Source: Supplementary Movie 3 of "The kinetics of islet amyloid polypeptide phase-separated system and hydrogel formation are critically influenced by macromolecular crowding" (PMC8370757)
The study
The authors mix synthetic human IAPP, a peptide linked to type II diabetes, with glycerol (raises viscosity) or with the crowding polymers dextran 70 kDa or Ficoll 400 kDa, and follow the phase-separated system by rheology and live confocal microscopy. There are no cells.

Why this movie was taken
It is the Ficoll condition. 3.6 µM IAPP, 0.4 µM biotinyl-IAPP and 0.08 µM avidin D fluorescein (reporter of IAPP assembly, shown green) were incubated with 6% Ficoll in a sealed, inverted well of a 96-well plate at 25°C. Confocal z stacks (10× objective, 5 µm steps, 1417 × 1417 µm) were collected without a gap for at least 15 h. Each frame is a 3D reconstruction in a box, with the air–water interface at the front and the bulk solution behind. A title card comes first. A small colour bar at lower right appears to be a time scale for particle tracks; its values are not legible. Scale bar at lower left, apparently 200 µm. Frame interval not given.

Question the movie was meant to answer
With Ficoll present, how are labelled IAPP assemblies distributed at the air–water interface, and how do their number and movement behave over time?

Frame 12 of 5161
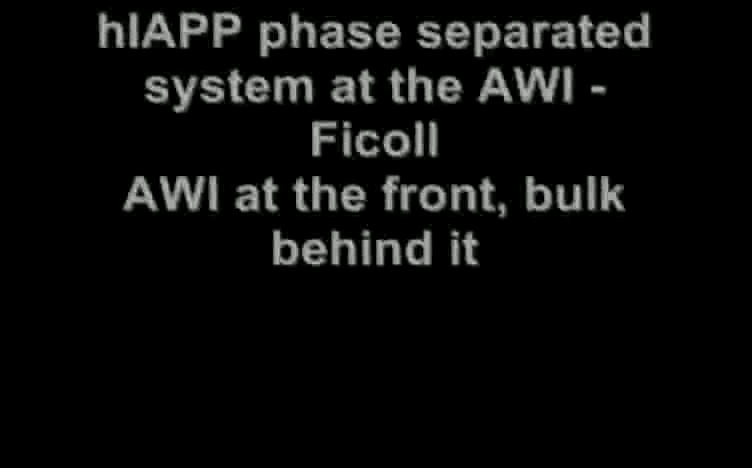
Human IAPP is a 37-residue peptide hormone that pancreatic β-cells co-secrete with insulin, and its amyloid deposits accompany type II diabetes. Here it acts alone, without cells or membranes. In other work, the peptide, which is amphipathic, adsorbs to the air–water interface, where its high local concentration promotes assembly; it can separate into peptide-rich droplets that mature into a gel containing fibrils. One peptide in ten carries biotin, which binds avidin-fluorescein, so bright spots should report where many labelled peptides have gathered. The signal cannot by itself tell liquid droplets from gels or fibrils, and avidin, with four binding sites, might crosslink some peptides.

Ficoll, a compact branched sucrose polymer, pulls the system two ways. Its excluded volume should favour peptide association, while its viscosity should slow diffusion to the interface and the movement of assemblies. The movie tests how these effects balance in the number, distribution and mobility of assemblies at the interface, with the bulk solution behind as their probable source.

The peptide's present state is unknown: this frame is only the title card, naming the Ficoll condition and the viewing geometry. "Phase separated" is the authors' description, not yet something the images show.

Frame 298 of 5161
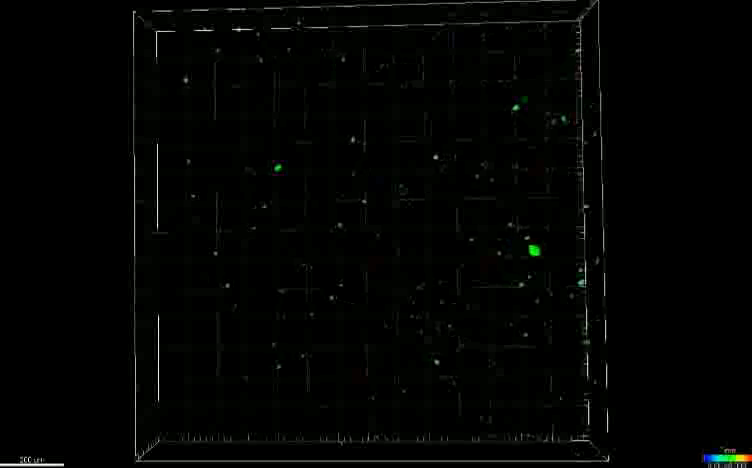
IAPP is reaching the interface view as ready-made, micrometre-scale assemblies, with no continuous sheet visible. Labelled bodies start few and become about twice as numerous on one side of the field as on the other. Roughly a third of the newly settled ones can be followed gliding tens of micrometres from the populated side toward the sparse side, then stopping abruptly, several of them beside the largest. A shared direction and a sudden halt suggest that liquid flow in the bulk carries assemblies until they catch at the interface, perhaps in a peptide film; in other work, 4 µM IAPP gels at the air–water interface within about half an hour [PMC4989184]. The face-on view cannot confirm the depth at which each one stops.

The largest assembly, about 40 by 33 µm, appears abruptly, first elongated, then compact, and thereafter scarcely changes. Peptide adding on in place would be more gradual, so a preformed aggregate probably arrived here too. The rounding could be liquid-like relaxation, but rotation or late arrival of part of the body would look similar.

Small pale specks are probably dim labelled assemblies, because the video drops the colour of faint bodies.

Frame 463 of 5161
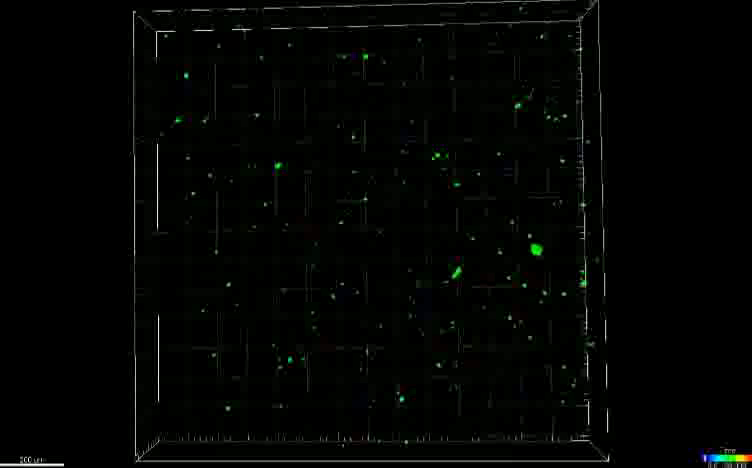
IAPP assemblies are now accumulating at the interface mainly by arrival, not by enlargement of those already there. Detectable bodies rise by about 40%, including on the side that was nearly empty, so the early one-sidedness is fading. Over a quarter of the newly settled bodies can be followed gliding some 50 µm toward the sparse side before stopping, and hardly any come the other way.

The clearest arrival is a second large assembly, a rod about 44 µm long. It becomes visible as a short streak about 110 µm nearer the largest assembly, slides toward the sparse side while its visible length grows, slows steadily, and stops within about 50 frames. Bulk flow therefore probably delivered a preformed aggregate, and the slowing fits its coming to rest against the interface, where a peptide film could hold it. Growth in place is excluded for this body.

Once settled, the rod stays elongated. That argues against rapid liquid-like rounding and suits a gel-like or fibrillar aggregate, though tilt or incomplete fusion remains possible. The largest assembly barely moves or grows, and nearby specks persist, so it is not visibly consuming them.

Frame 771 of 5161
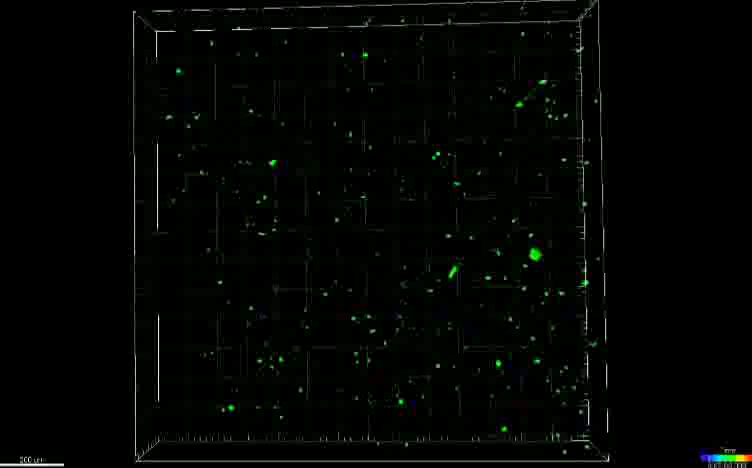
IAPP assemblies keep settling at new places, while those already present grow little. Detectable bodies rise by about half. Nearly half of the newcomers can be followed gliding, typically 60 µm, toward the sparse side before they stop, and none comes the other way. A steady stream in the bulk is therefore probably the main supply, with some local assembly still possible for those that simply appear.

Settled assemblies on the sparse side also drift together, about 25 µm toward that edge, keeping their spacing, while those on the populated side hardly move. Independent diffusion would scramble that pattern. The drift points the same way as the gliding arrivals but is some thirty times slower, as expected if the bulk stream drags a viscous or gel-like peptide film in which the settled bodies are held. Ficoll's viscosity alone should slow both kinds of motion, so it does not explain the contrast.

The elongated assembly stays rod-like throughout, which strengthens the case for a gel-like or fibrillar body over a freely flowing droplet. The largest shifts about 15 µm without growth, roughly at right angles to the drift.

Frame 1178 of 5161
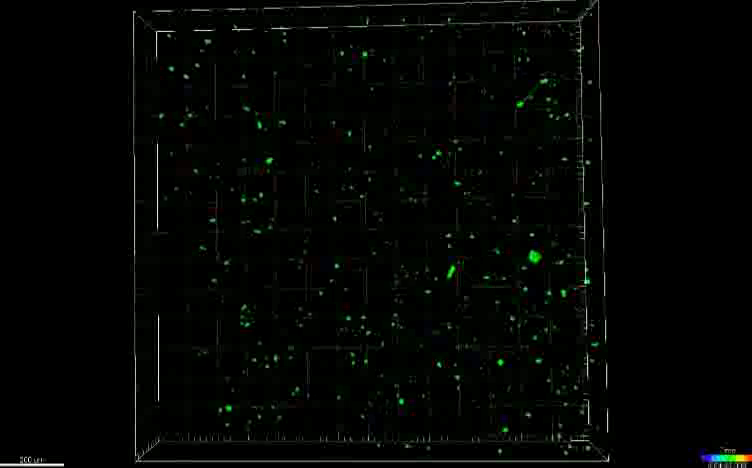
IAPP assemblies go on accumulating at many separate sites. Detectable bodies rise by about 40%, and more than a quarter of the newcomers can be followed gliding toward the sparse side before stopping. Assemblies now occupy most of the interface view, although the side that filled first still holds about half as many again.

The most telling structure is a loose cluster on the sparse side, about 40 by 65 µm. It begins as two or three bodies and gains members until at least half a dozen lie together, and its total signal roughly doubles. The members stay distinct. Freely flowing droplets in contact should tend to fuse, so these may be gel-like bodies, held apart by a peptide film or Ficoll's viscosity, or separated in depth. Capture of passing assemblies or arrival of a porous aggregate could both have built it.

The largest assembly and the rod stay the same size, so coarsening is not evident. On the sparse side, neighbours drift another 14–19 µm toward the nearest edge, slower than before but throughout the interval. A stream that weakens while it drags a shared film would fit better than independent diffusion.

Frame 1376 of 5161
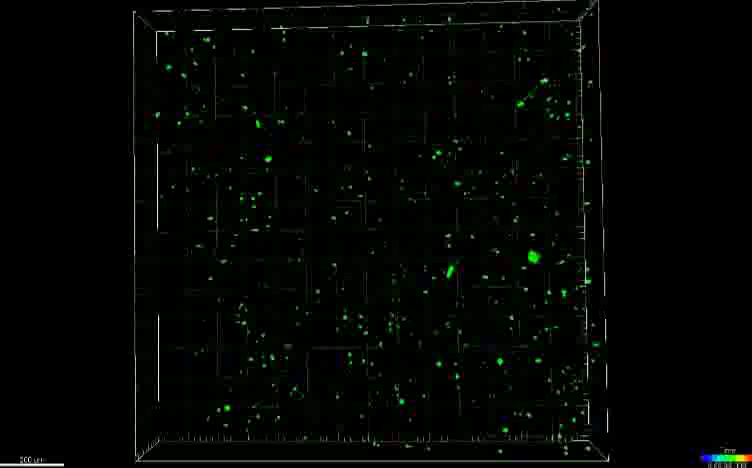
IAPP still gains detectable assemblies at scattered sites, about 12% more, while its largest ones stay stable. About a quarter of the newcomers can be followed gliding in toward the sparse side, so the stream from the bulk is still supplying them. The largest assembly and the rod neither grow nor round up, so there is still no sign of coarsening.

The loose cluster on the sparse side persists. Its members remain side by side and separate, and their combined signal stays within about 10% of its earlier level, which continues to suit gel-like bodies or bodies held in a film. It looks weaker only because the video drops their label colour.

Assemblies on that side shift together by another 7–13 µm toward the nearest edge, at nearly the pace they had before, while those on the opposite side hardly move. The drift is therefore continuous, and its smooth fall across the field suits a film dragged unevenly by flow beneath it.

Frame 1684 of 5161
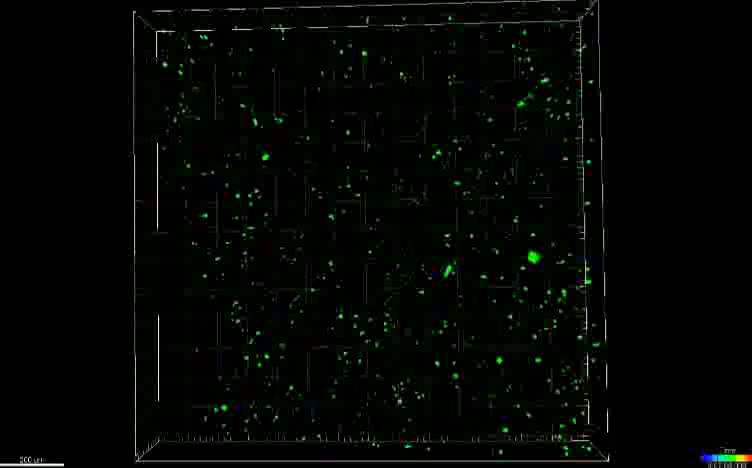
IAPP assemblies continue to arrive and settle while the layer that holds them drifts. Detectable bodies rise by about 20%, and nearly a third of the newcomers can be followed gliding some 50 µm toward the formerly sparse side before stopping. The two sides of the field are now almost equally populated. The largest assembly is unchanged and the rod stays elongated, so the gain is in number, not size.

Midway down the formerly sparse side, settled assemblies shift 13–21 µm toward the nearest edge, those high on that side about 11 µm, the rod about 7 µm and the largest almost nothing. This graded motion argues against whole-sample movement and suits a deformable peptide film pulled by flow beneath it. Those high on that side also move toward the upper edge, so the layer spreads in two directions.

Midway along the lower edge, one compact bright assembly persists at nearly constant signal while several small bodies collect around it, forming a loose group without fusing. It seems to dim only because its label colour is lost at a video refresh.

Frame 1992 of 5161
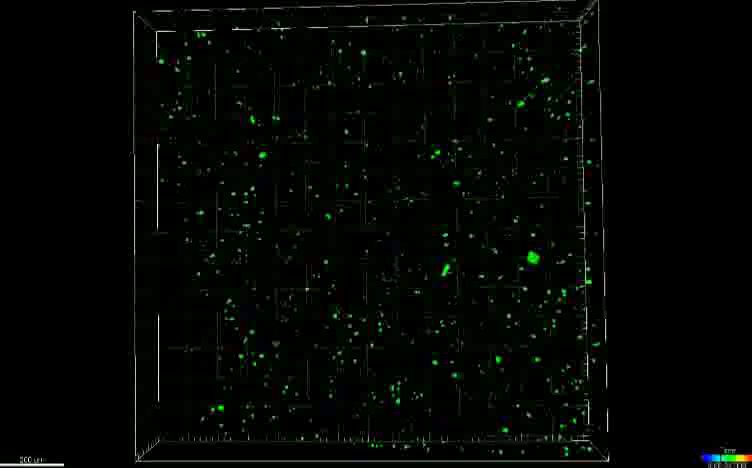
IAPP assemblies keep arriving and being carried by a slow shared drift, with little enlargement. Detectable bodies rise by about 14%. About one newcomer in five can be followed gliding in toward the formerly sparse side, and none is seen coming the other way.

Midway down that side, settled bodies move 14–20 µm toward the nearest edge, those high on it about 12 µm, the rod about 6 µm and the largest about 2 µm. The spacing between the two sides therefore widens, as expected from a peptide film being stretched by uneven flow; independent diffusion would not give this shared direction. Much of the apparent motion comes in steps at video refreshes, but over longer stretches it is steady.

The loose group around the compact assembly near the lower edge keeps its members separate, and the compact one keeps its signal. Contact has therefore not led to fusion over several hundred frames, which favours gel-like bodies or bodies held in a film. The rod still does not round up, and coarsening remains inconspicuous.

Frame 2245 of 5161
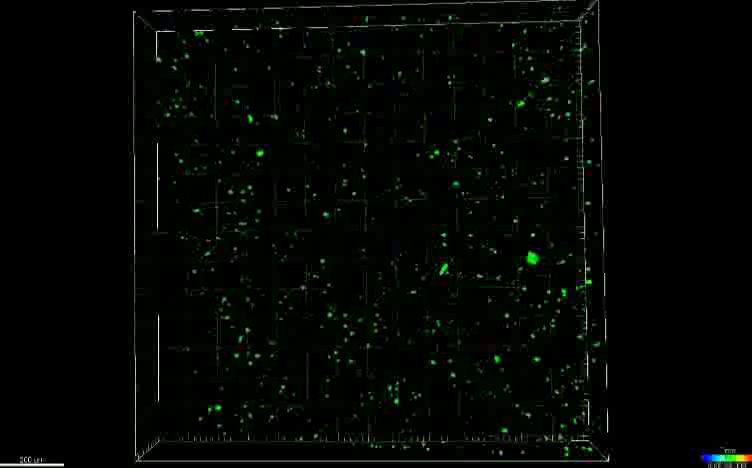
The supply of new IAPP assemblies to the interface appears to be slowing, while those already settled keep drifting together. Detectable bodies rise by only about 4%, and far fewer newcomers can be followed gliding in than before. Depletion of assemblies in the bulk, or a weaker stream, could explain this; the settled layer keeps its pace, which favours depletion.

On the formerly sparse side, those midway along the nearest edge move about 14 µm toward it, those farther up and down that side about 8 µm, the rod about 7 µm and the largest about 2 µm. This extends the graded pattern and suggests that the pull is strongest near the middle of that side, as flow beneath a deforming peptide film could produce.

Settled bodies keep their signal on average. Some change in appearance, but no more often than the video itself would produce, so neither uptake of peptide nor loss of reporter is shown. The loose group near the lower edge holds its spacing as separate bodies, and the rod still does not round up, consistent with a gel-like or fibrillar body.

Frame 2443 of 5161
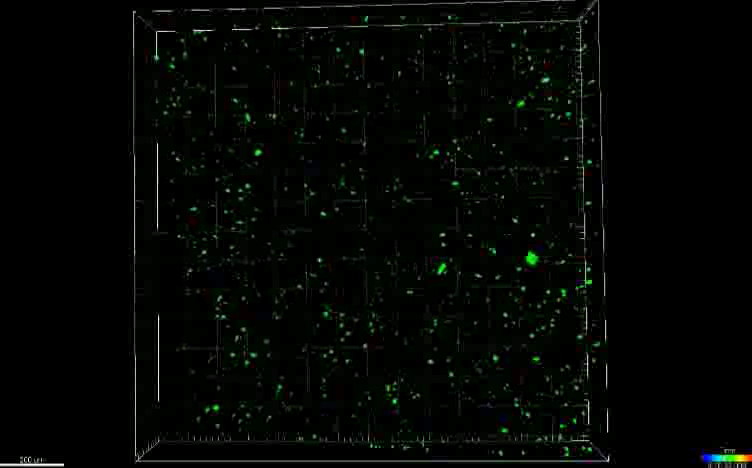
IAPP assemblies at the interface are being spread apart by continuing shared drift, not coarsening, and newcomers are now few. The largest moves about 2 µm, the rod about 7 µm, assemblies between it and the formerly sparse side about 7–9 µm, and those midway down that side about 11 µm, some up to 15 µm, toward the nearest edge. Across the middle of the field this is a nearly steady rise with distance, which fits a stretching peptide film, although a sheared liquid flow could look the same. Near the lower edge the motion levels off before the side is reached, so the pull is not uniform. Much of the movement again comes in one step at a video refresh.

The elongated and compact bright assemblies high on the formerly sparse side both remain in place. On average, settled bodies keep their signal, so general bleaching is not evident and no transfer of peptide between them is shown. The rod remains elongated, and no fusion is evident.

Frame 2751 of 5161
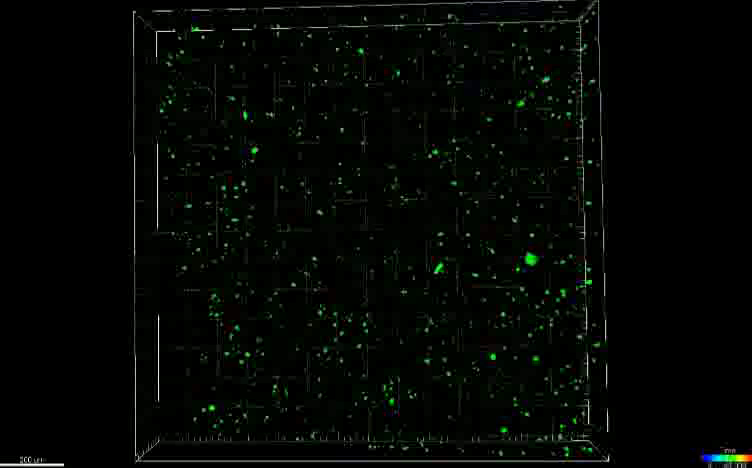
The IAPP layer keeps stretching while few new assemblies join it; detectable bodies rise by only about 3%. The largest assembly moves about 4 µm, the rod about 9 µm, those midway down the formerly sparse side about 18 µm, and a group low on that side up to 20 µm, all toward its edge. The pace per frame matches that of the previous interval, so the motion is neither accelerating nor fading, although video refreshes break it into steps.

Assemblies higher on that side also climb about 7 µm, while those lower down keep their level. The layer therefore spreads up the field as well as sideways, with no convergence in exchange. The interface may be widening there, or fluid may be welling up from the bulk and pushing the film apart.

Individual bodies keep their signal on average, so uptake of peptide by settled assemblies is not shown. The rod still does not round up, its tilt is now clearly greater than when the widespread drift began, and no fusion is evident.

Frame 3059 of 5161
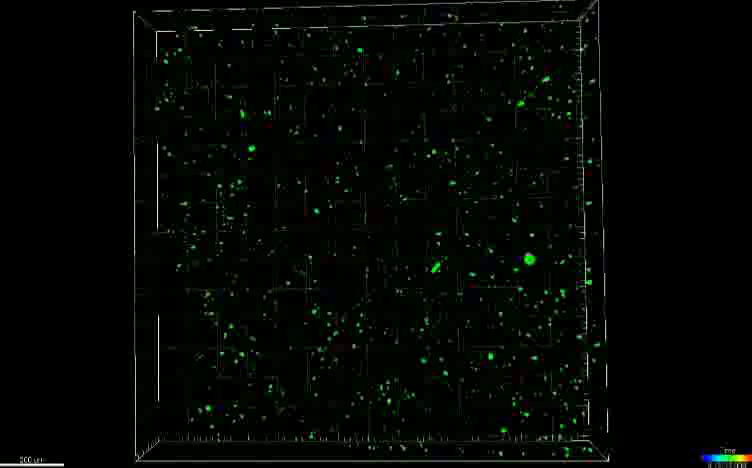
The number of IAPP assemblies at the interface has levelled off, and those present continue to spread apart without coarsening. Detectable bodies do not rise measurably and gliding arrivals are now rare, so the bulk is probably running out of assemblies able to reach or stick to the interface.

The largest moves about 4 µm, the rod about 10 µm, assemblies midway down the formerly sparse side about 14 µm, and those low on that side 8–17 µm toward their edge. Higher on that side, assemblies also climb about 6 µm, while those lower down barely move vertically. This spreading in two directions again favours a widening interface or fluid welling up from the bulk over a purely sideways pull, though a deforming peptide film remains possible. Since the drift persists when arrivals are few, it does not depend on assemblies being added.

The largest keeps its size and nearly the same outline, so liquid-like relaxation is not shown. Settled bodies keep their signal on average, the rod stays elongated, and no fusion is evident.

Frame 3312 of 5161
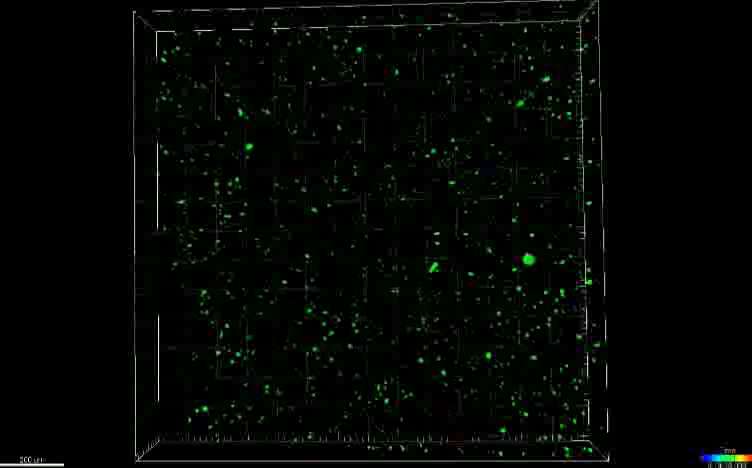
The IAPP layer keeps deforming in the same pattern, without coarsening. The largest assembly moves only about 3 µm and the rod about 7 µm toward the formerly sparse side. Assemblies in the lower middle near that side move about 10 µm, some up to 16 µm, those midway down the side about 12 µm, those low on it about 9 µm, and the bright one high on it about 9 µm, partly upward. Motion therefore rises across most of the field but not all the way to the edge in the lower part. The same proportions held in the previous intervals, so this is one persistent, uneven flow, probably dragging a deformable peptide film.

The number of detectable bodies is almost unchanged and gliding arrivals have nearly ceased, yet the drift continues at a similar pace. The stream that moves the film can thus persist when little material is left in it to settle.

Settled bodies keep their signal on average, so neither growth nor loss of reporter is shown. The rod stays elongated, and no fusion is evident.

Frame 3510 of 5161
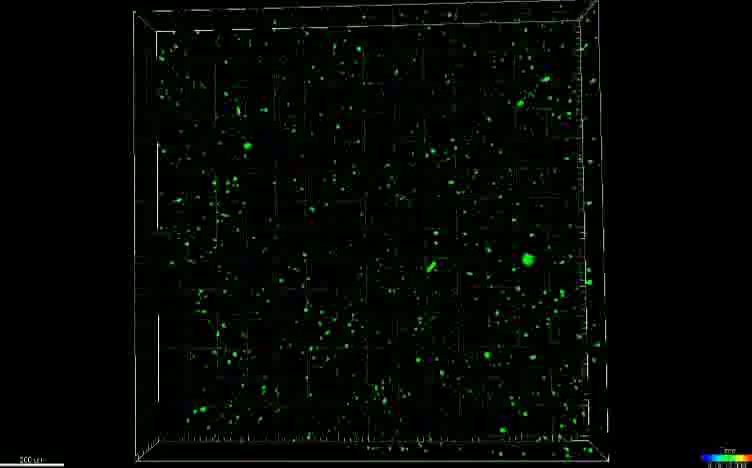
IAPP assemblies keep drifting without coarsening, and their number is steady. The largest moves at most about 3 µm and the rod about 7 µm toward the formerly sparse side. Assemblies in the lower middle, low on that side and midway down it move about 8–14 µm, against about 6 µm for a bright one higher up. This again fits the same uneven flow, strongest in the middle and lower parts of that side, probably dragging an interfacial peptide film.

Individual bodies keep their signal on average. Brief changes in the look of small ones go both ways, often coincide with video refreshes, and do not alter their total light, so they do not report recruitment or loss of peptide. The low pair on the sparse side remains two bodies a short distance apart. Its failure to fuse, like the rod's failure to round up, fits gel-like or fibrillar bodies, or bodies pinned in a film.

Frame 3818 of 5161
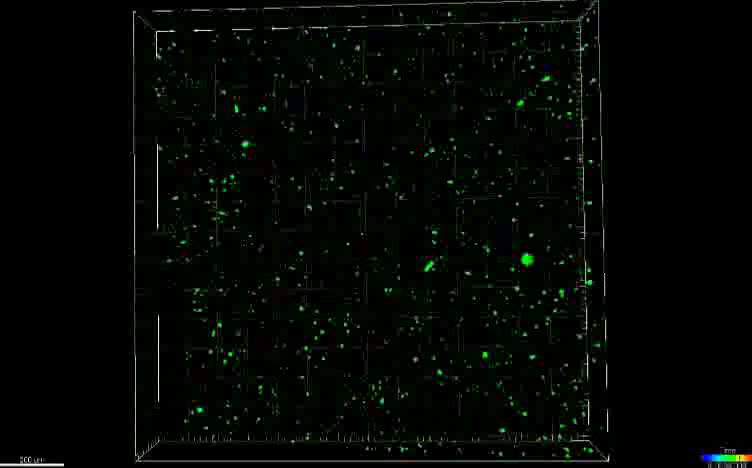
IAPP assemblies keep moving as an uneven shared layer, with no increase in number and no merging. The largest moves about 3 µm, the rod about 8 µm, the bright assembly high on the formerly sparse side about 10 µm, and those in the lower middle, low on that side and midway down it mostly 8–15 µm, all toward the same edge. Allowing for the longer interval, the layer moves in the same proportions as before but slightly more slowly. The stream may be weakening, or the peptide film may be stiffening; the movie cannot separate these.

Settled bodies keep their signal on average, so there is no sign of peptide passing between them. The low pair on the sparse side still consists of two bodies side by side, although the smaller is hard to see at the end. Contact without fusion, and a rod that still does not round up, continue to favour gel-like or fibrillar assemblies.

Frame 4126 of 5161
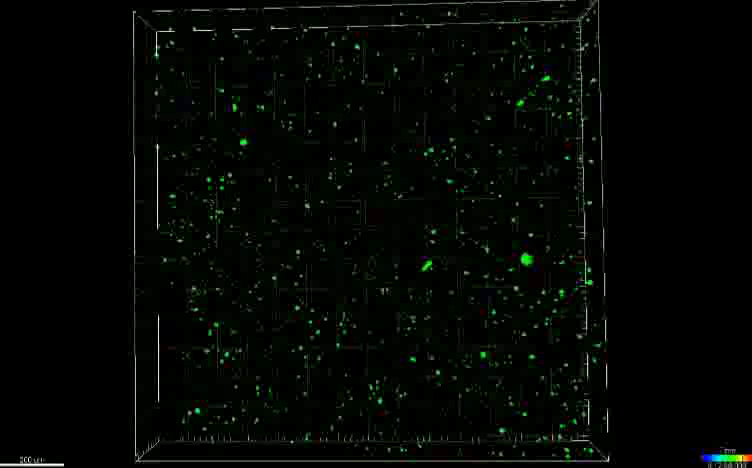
IAPP assemblies remain in the same regime of slow, uneven drift without visible coarsening. The largest moves about 3 µm and the rod about 6 µm toward the formerly sparse side. Assemblies in the lower middle and low on that side mostly travel 8–14 µm, and those midway down it about 10 µm. The bright body high on the sparse side moves about 5 µm sideways and climbs about 5 µm. Over an interval as long as the last, most of these shifts are smaller, so the drift is gradually losing speed while keeping its pattern. A weakening stream, or a peptide film that resists it more, would fit.

The number of detectable bodies is steady and almost none can be followed gliding in, so exchange with the bulk is now small. Settled bodies keep their signal on average. The rod still does not round up, but it has turned further toward the direction of drift, as expected where assemblies below it travel farther than those above. No fusion is evident.

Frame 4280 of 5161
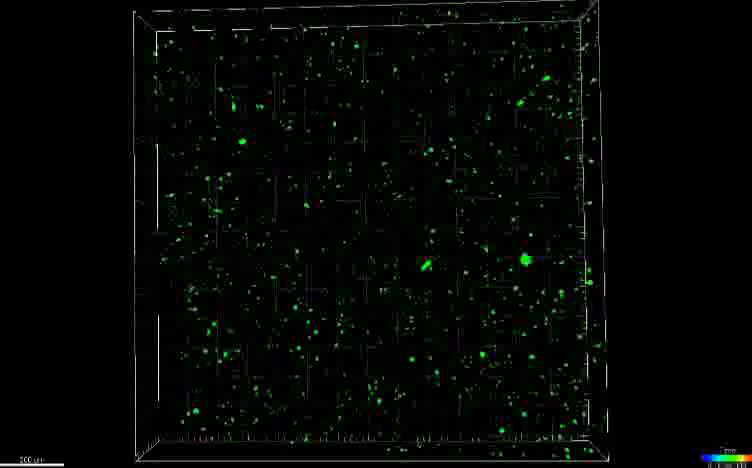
IAPP assemblies remain in the same slow drift, with no visible coarsening. Over an interval half as long as the last, the rod moves about 3 µm, the bright body high on the formerly sparse side about 4 µm, those midway down that side about 5 µm, and several in the lower middle 5–9 µm; the largest scarcely moves. The lower middle leads, and the pace per frame is close to that of the previous interval.

Settled bodies keep their signal on average, including the bright one near the lower corner. Small bodies that seem to gain or lose label do so about equally often and mostly at a video refresh, so no lasting exchange of peptide is shown. Two bodies low on the sparse side lie side by side without fusing, and the rod stays elongated, which together continue to suit gel-like or fibrillar assemblies held in a film.

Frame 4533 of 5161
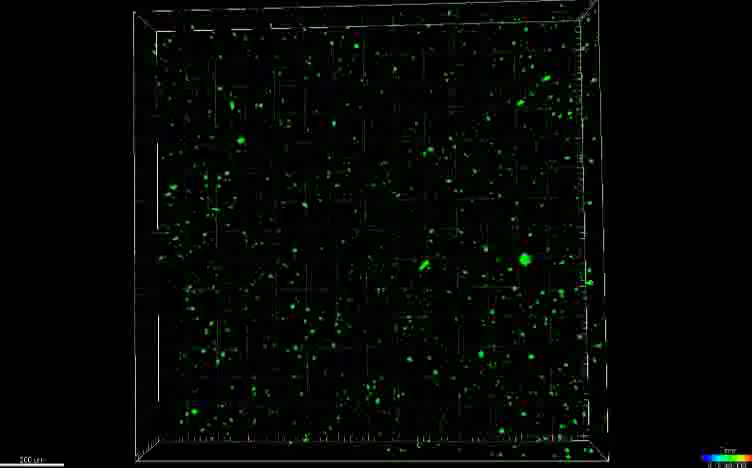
IAPP assemblies keep drifting slowly and unevenly, without enlarging. The largest assembly moves about 2 µm and the rod about 5 µm toward the formerly sparse side. The bright body high on that side moves about 4–5 µm sideways and climbs about 3 µm, while those midway down it, low on it and in the lower middle move about 5–10 µm. The lower middle therefore still leads, as expected if a local flow drags an interfacial peptide film, and the pace per frame is slightly lower than before.

The compact body near the lower corner keeps the same total signal throughout and still has its small neighbour beside it, so neither recruitment nor loss of peptide is seen there. The number of detectable bodies is also steady. An interface that neither gains, loses nor merges assemblies while it slowly deforms suggests that they are locked into a common layer. The rod stays elongated, and no fusion is evident.

